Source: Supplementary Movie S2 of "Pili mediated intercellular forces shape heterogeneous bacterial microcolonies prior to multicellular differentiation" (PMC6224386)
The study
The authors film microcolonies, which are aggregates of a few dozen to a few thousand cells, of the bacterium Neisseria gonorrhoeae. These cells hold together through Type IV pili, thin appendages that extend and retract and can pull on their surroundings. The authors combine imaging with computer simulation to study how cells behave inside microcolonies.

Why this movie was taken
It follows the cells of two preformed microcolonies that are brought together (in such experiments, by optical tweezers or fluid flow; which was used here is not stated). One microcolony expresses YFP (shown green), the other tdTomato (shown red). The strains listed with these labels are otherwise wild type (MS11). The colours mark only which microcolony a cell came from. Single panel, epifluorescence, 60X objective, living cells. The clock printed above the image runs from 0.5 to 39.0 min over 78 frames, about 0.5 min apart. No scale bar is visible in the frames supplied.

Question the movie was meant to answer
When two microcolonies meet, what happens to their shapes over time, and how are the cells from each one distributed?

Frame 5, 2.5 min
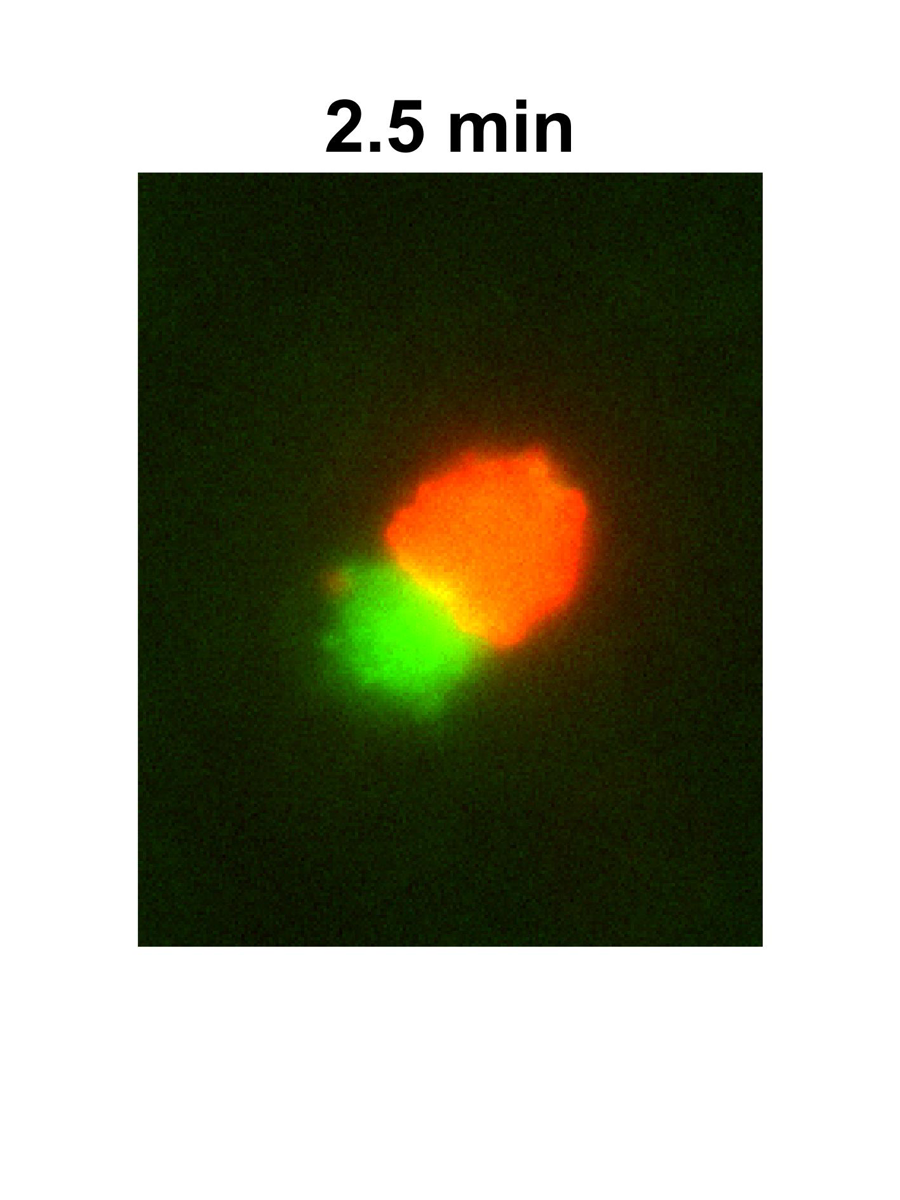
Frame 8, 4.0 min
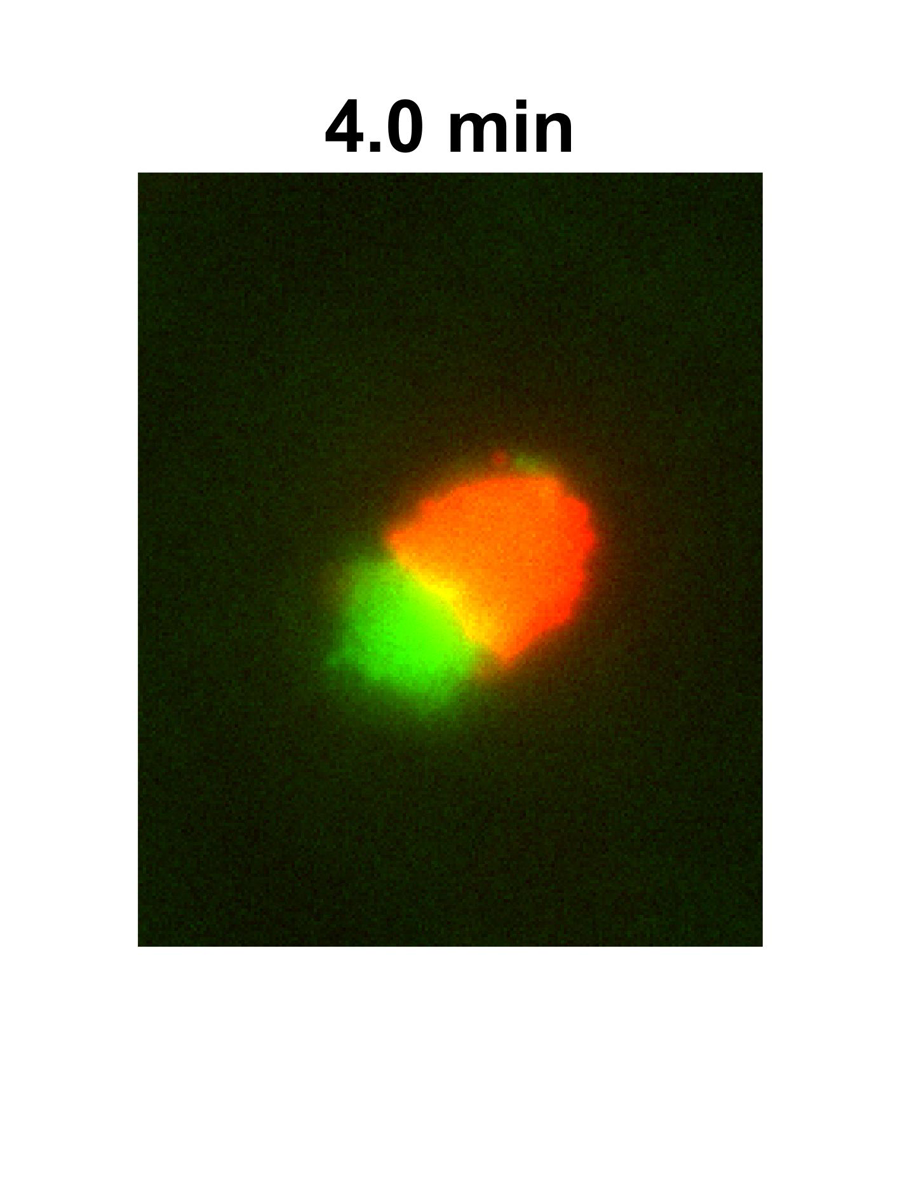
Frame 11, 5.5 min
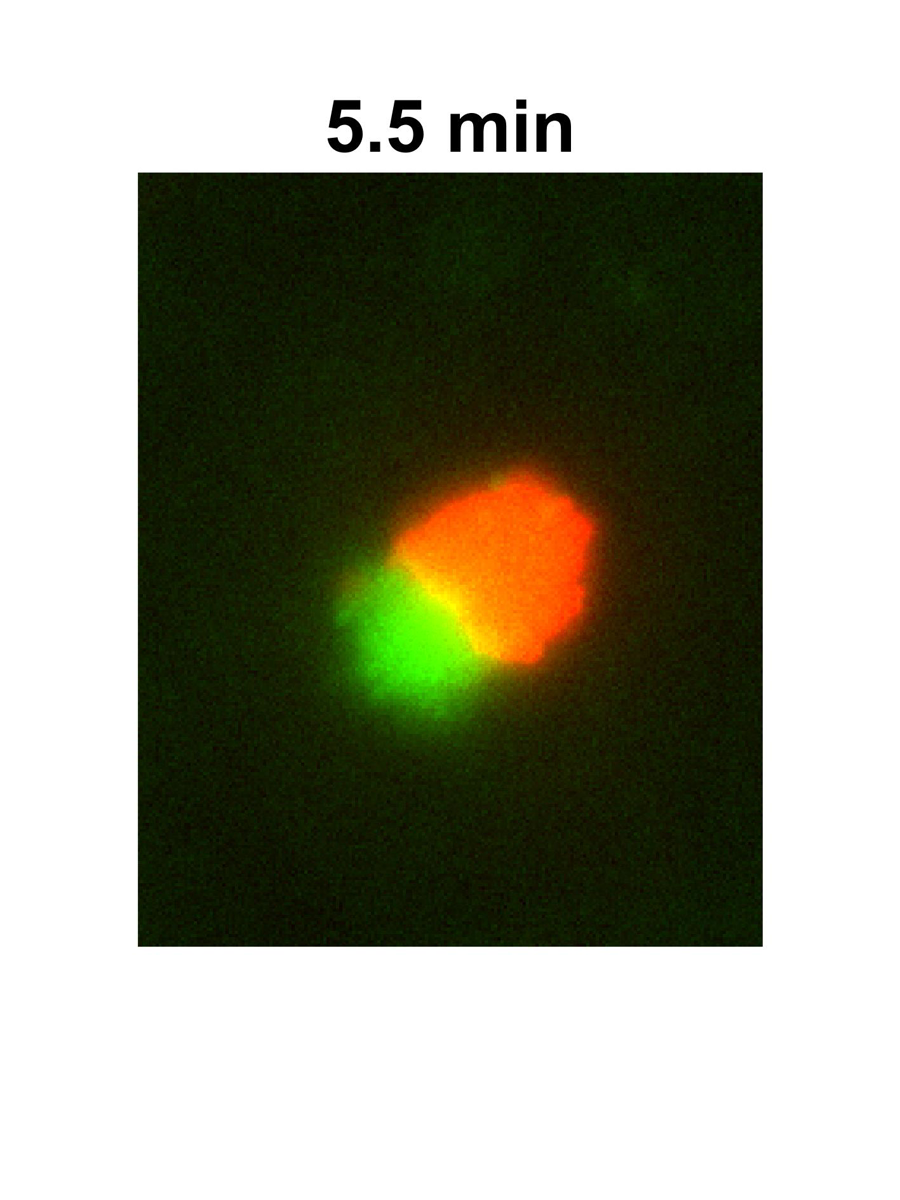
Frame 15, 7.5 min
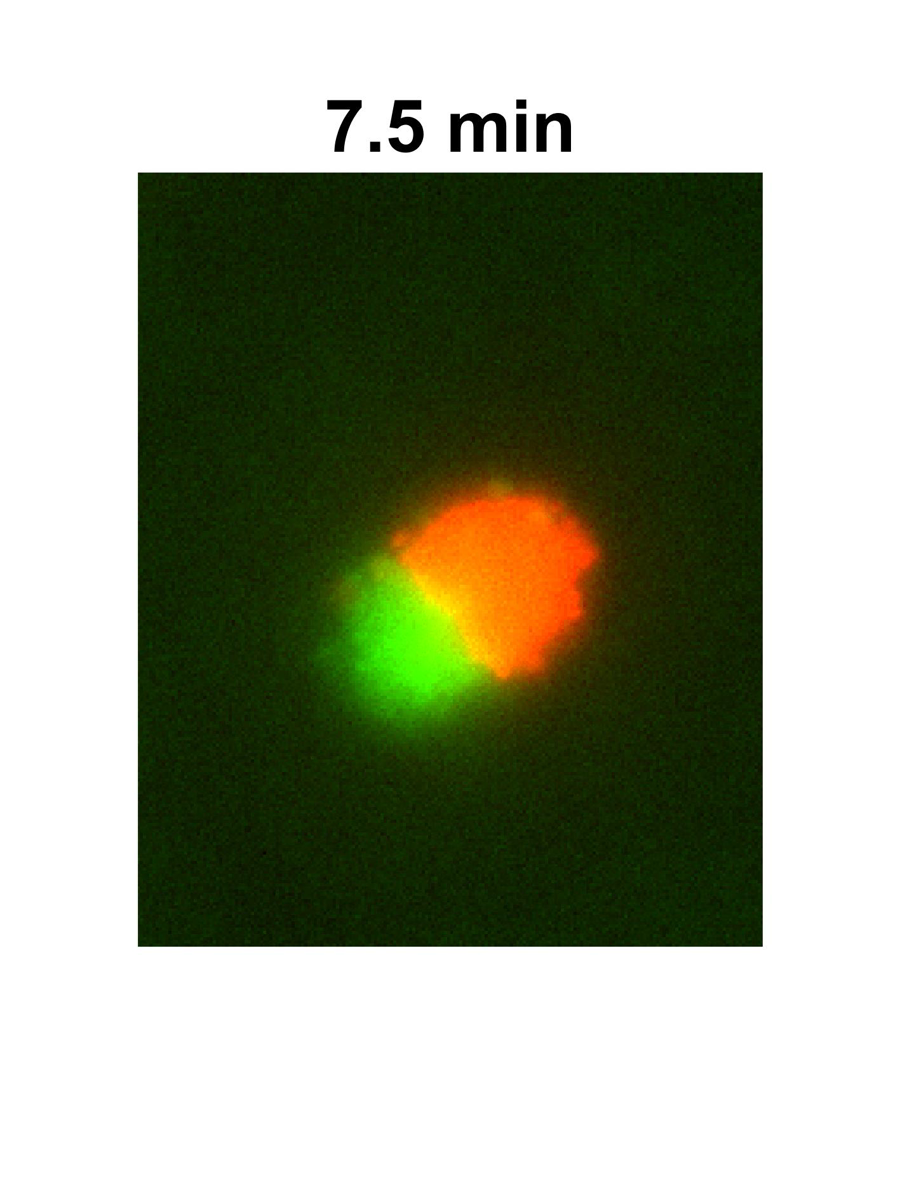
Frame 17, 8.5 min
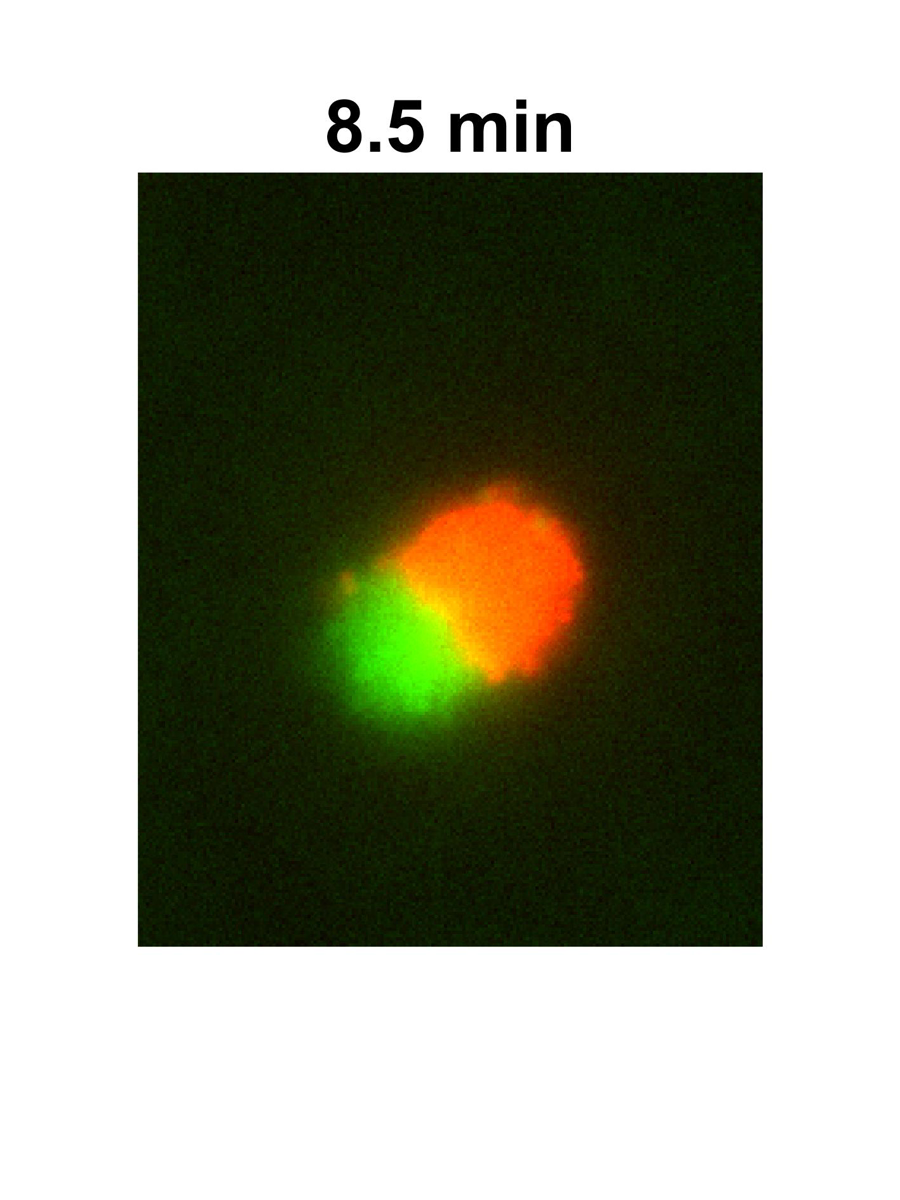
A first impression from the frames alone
The surface rearranges within about a minute while the boundary between populations holds for 36 min. Seen: buds, protrusions and specks form, blunt or move between successive images, yet the YFP/tdTomato boundary stays coherent from contact to the end, and from about 18 min mottling is visible inside the tdTomato half. Inference: a mobile outer layer surrounds a caged core, so the aggregate is mechanically uneven rather than a uniform drop. Established: simulations with fewer and shorter-lived pulling bonds on surface cells (cited in the notes) predict this. Rim cells moving in and out of focus, and exchange hidden within one label, weaken the case.

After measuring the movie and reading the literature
Restless surface, slow core in merging gonococcal microcolonies
In one filmed fusion of two gonococcal microcolonies, the surface pattern changed over a few minutes while the interior and the boundary between the two groups stayed largely in place for over half an hour, which is the main result the paper itself reports.

The decisive tests (three-dimensional cell tracking, a retraction mutant, more two-colour mergers) cannot be run on this material, and one test that could be run went partly against the claim. Allowing each patch to re-align locally leaves only 4-5 of 8 rim sectors less persistent than the core. The movie alone therefore does not show that surface cells change neighbours rather than slide or follow a changing outline.

What is seen, in one merger, is this. The boundary between the populations persists from contact to the end. Its YFP 10-90% width goes from 39 px to 44-54 px for most of the movie and 58 px at the end, and it turns by about 20 degrees. Since any stiff aggregate would keep a boundary, I compared depths in the tdTomato half, frames 43-75, where red is not clipped. At a lag of 4 min, 8 of 8 rim sectors had less texture memory than the core median, again 8 of 8 at 8 min, and both time halves agree. On average the rim keeps 0.48 after 4 min and the core 0.89. Smooth static shape supplies about 29% of the core signal; subtracting it leaves 0.23 against 0.74. A core jittered artificially loses its pattern. The core pattern usually, but not always, followed the aggregate better than the camera. Movie S3 agrees weakly: only its deepest zone stands apart.

Three parts of the first reading need correction. 'Within about a minute' fits some specks by eye, but the rim pattern takes about 4 min to lose half its correlation. Mottling 'from about 18 min' appears as bleaching ends display clipping (86% of interior pixels clipped at 18.5 min, 3% at frame 43), so its onset is an artefact. Green images are refreshed only every second frame, and frames 76-78 follow an abrupt red drop. 'Mechanically uneven' is untested: no force or stiffness was measured.

The best explanation is still a motile layer around a slow core, mainly because the paper tracked single cells and found diffusion falling sharply with depth (Fig. 3). The pilus-bond cause is inferred from its simulations. The paper uses this very merger, 'a mostly flat contact region', to introduce a motile envelope and a less motile core (Fig. 2c). Modelling (PMC8132470) and later confocal tracking (PMC7877761) report the same gradient. What remains new is a set of numbers for one merger, so the score is low.

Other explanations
1. Local sliding, outline change or imperfect registration at the rim rather than exchange of cells. For: local re-alignment leaves only 5 of 8 (4 min) and 4 of 8 (8 min) rim sectors below the core median. Against: at 8 min several sectors stay at 0.39-0.71 even so, and small patches are favoured by the search. Not excluded in this movie, and sliding would itself be surface motion.
2. Optical: rim cells seen singly and crossing focus, core a depth-average. For: lower core contrast (s.d. 0.022 against 0.057). Against: a jittered core decorrelates, though that control shifts the whole image and does not simulate independent cells. About 5-8% as the main cause.
3. Static shape or fixed illumination giving false core memory. For: 29% of core signal at 10 px smoothing, high laboratory-frame correlation. Against: the ordering survives shape subtraction, and registered correlation exceeds the laboratory frame at 1 min (0.98 against 0.90). Contributes; about 3% as the main cause.
4. Clipping: explains the onset of mottling, not the contrast at frames 43-75.
5. Uniformly viscous drop: the boundary alone cannot exclude it; the paper's Fig. 3 does. About 2%.

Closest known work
Nearest: PMC6224386 (opened), the source paper: same movie, same surface/core reading, plus single-cell tracking. Left as new: only texture-memory numbers and boundary width and tilt for this one merger.
PMC8132470 (opened in passages): model with a motility gradient of about 1 um and a 'two-component' colony in coalescence; simulation.
PMC7877761 (opened in passages): confocal tracking, diffusion tending to decrease with distance from the colony edge, 'in agreement with previous reports'; no merger in the passages read.
PMC9847958 (opened in passages): describes gonococcal colonies as fluidised by pilus tug-of-war and refers to 'reshuffling of caged cells induced by pili retractions'; its subject is membrane potential.
PMC4565587 (opened in passages): merging model stating that the extent of mixing of cells from two clusters is not known.

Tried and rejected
Tangential mixing along the rim: fits unstable (3 to 440 px), nothing claimed. Local re-registration of patches: went against a claim of cell exchange at the rim. Physical units and a diffusion bound: no scale bar in the movie and no stated bar length for Fig. 2c. Mottling onset as biology: rejected, clipping. Red texture before frame 43: unusable. Other-colour specks as exchange: a red speck sits on the green colony at movie frame 1, so not counted. Frames 76-78: left out of the dynamics. Supplement images: not displayable. Not possible here: 3D tracking, pilT or low-pilus strains, further two-colour mergers.

